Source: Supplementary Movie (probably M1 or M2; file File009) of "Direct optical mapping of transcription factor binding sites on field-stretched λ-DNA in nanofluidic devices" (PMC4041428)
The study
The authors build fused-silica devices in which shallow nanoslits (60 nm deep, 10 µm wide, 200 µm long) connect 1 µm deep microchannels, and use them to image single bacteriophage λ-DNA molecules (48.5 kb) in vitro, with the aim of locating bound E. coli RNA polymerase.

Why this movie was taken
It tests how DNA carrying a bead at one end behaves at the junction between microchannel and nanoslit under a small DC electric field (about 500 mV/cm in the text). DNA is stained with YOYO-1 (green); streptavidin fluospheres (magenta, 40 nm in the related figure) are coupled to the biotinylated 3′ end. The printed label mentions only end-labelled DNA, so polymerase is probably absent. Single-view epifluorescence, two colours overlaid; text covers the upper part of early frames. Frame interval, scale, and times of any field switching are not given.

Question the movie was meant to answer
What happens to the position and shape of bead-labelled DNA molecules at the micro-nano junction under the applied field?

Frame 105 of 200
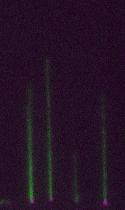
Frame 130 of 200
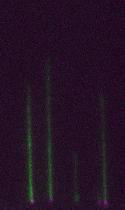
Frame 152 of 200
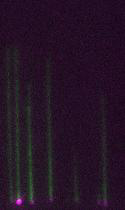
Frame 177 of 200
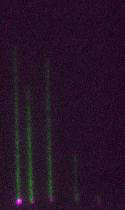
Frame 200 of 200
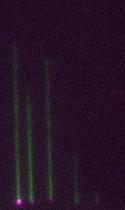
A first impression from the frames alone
Captured DNA gains YOYO-1 signal after it is already at full extension, without its tip moving. Seen: the strand caught at frame 145 starts almost even along its length and gains about half its signal by frame 152, mostly toward the bead, with a fixed tip. The faint neighbour caught at 151-152, the long strand at 48-54 and the left strand after 48 also brighten. Established: pulling a chain out thins it and should dim it; tension slows YOYO-1 release (PMC4557362); intercalation lengthens the DNA contour. Inference: tension-favoured dye uptake is attractive, but so much added intercalation should also lengthen the strand, which is not seen. This leaves slow feeding of slack from the mouth balanced by other changes, a change of dye binding mode or quantum yield, focus settling, or extra DNA. If it is dye uptake, YOYO-1 would act as a local tension reporter.

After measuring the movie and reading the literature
Newly caught DNA brightens most near its bead
In one movie, DNA molecules newly caught by a bead and stretched by an electric field keep brightening after they stop lengthening noticeably, usually most near the bead; stain held better on the pulled end could explain this, but that cause was not tested.

Newly captured DNA in this movie brightens after it is already stretched: 5 of 5 captures rise, and 4 of 5 rise more toward the bead. Two are clean, full-length single strands. The main one starts nearly flat at frame 145 and ends about 1.1-fold brighter at its tip and 2.4-fold near its bead by fitted plateaus. Its neighbour starts at the same brightness and tip row and develops the same gradient before it is lost.

The cause is untested. No wash, covalent label, field series, force or dye concentration is available. Neither of two testable RNAP movies repeats the effect, and in one a strand gained toward its tip instead. Saturated or already exchanged dye could explain the absence, but was not shown.

Ordinary artefacts do not fit. Background, noise and strand width stay constant, and older strands do not share the rise. Slack feeding is unlikely because both ends are already in place and the neighbour has no emptying reservoir at its mouth. The main strand's tip does creep forward about 3 pixels, so the first reader's fixed tip is approximate.

Tension-favoured dye retention remains the leading account, at about even odds. Tweezers work established that tension mainly slows YOYO-1 release (PMC4557362). An end-held chain in a field should be tightest at its anchor, so shared initial slopes and longer time constants toward the bead are expected. The main strand shows this, and a shared-slope model beats a shared-time-constant model there. The neighbour prefers the reverse, over a short window beside a bright bead. The signature therefore holds in one of two clean cases. A dye supply graded from the mouth, or a change in dye brightness, is not excluded.

Dye competition between strands is weaker still. Two of four older strands dip beyond a capture-free null when newcomers arrive; one lies within the null and one shows nothing. After the frame-48 capture the long strand dims without recovering, and after the frame-29 capture older strands brighten while another large molecule leaves.

Lengthening of only 2% does not rule out uptake if staining is sparse, as the roughly 15.5 um length suggests at the stated pixel size. Uneven, slow YOYO staining at this nominal ratio is documented (PMC3799460).

The source figure for this movie and the supplement do not plot or describe brightening; the authors assume uniform labelling. What is left as new is a graded rise along end-held chains in one movie, a new setting for a known dye property if the interpretation survives a washed-dye and covalent-label control.

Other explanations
1. Dye supply or dye concentration graded from the mouth, not tension: about 20%. For: bead end is also mouth end; the neighbour's graded initial slopes fit this better than the tension model. Against: in the main strand the far end settles first rather than late.
2. Change in YOYO-1 brightness or binding mode, or light-driven recovery with bleaching: about 15%. For: needs no lengthening; no measurement here counts dyes. Against: why it should be graded from a flat start is unexplained.
3. Extra DNA molecules: about 5% for the main strand, shown for the left strand at 48 (second tip). Main strand has no time step or profile step, and the neighbour starts at the same brightness and tip row.
4. Slack fed from the mouth: about 5%. Bead and tip are in place at 145; the neighbour has no emptying mouth blob, its mouth signal rises 2,556 to 4,091. The main strand's mouth is partly hidden by bead glow.
5. Illumination, focus, display gain or frame filtering: about 5%. Background, noise and width are steady, older strands do not share the rise, and strands vanish within about two frames. Raw data are not available and linear display is assumed.

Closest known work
Nearest: PMC4557362 (passages opened). Same dye and lambda DNA; tension raises coverage mainly through slower release. Differs: known uniform tension and dye, two-bead optical trap. Left as new: a rise graded along one end-held chain in a nanoslit, in one movie, with cause untested.
PMC3799460 (passages opened): YOYO stains lambda unevenly and equilibrates slowly, including 1:5 in 0.5x TBE. Makes under-stained newcomers plausible. Differs: untethered DNA in nanochannels, no tension gradient.
PMC8234192 and PMC5687005 (not opened; abstract openings): two binding modes; YOYO bleaching.
Searches for a dye gradient on field- or flow-tethered DNA found no match; titles and abstracts only.

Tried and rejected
- Shared gain or illumination, focus, temporal filter: rejected by background, width, older strands, abrupt loss.
- Neighbour spill-over: the rise starts before 151 and persists after 164; neighbours fitted jointly.
- Mouth slack: no emptying blob for the neighbour.
- My own first claim of equal initial slopes with tension-graded time constants: narrowed to 1 of 2 clean captures.
- My own first claim that all older strands dip: narrowed to 2 of 4 after a null test; right strand within null, short strand none, no recovery of the long strand after 48.
- "Left strand lowest band rises quickly": its first-10-frame slope is flat.
- Fixed tip taken literally: main strand advances about 3 px; the long strand's tip shift (55.6 to 57.6) was not used because it is not tracked against signal and its bead centroid drifts about 0.5 px.

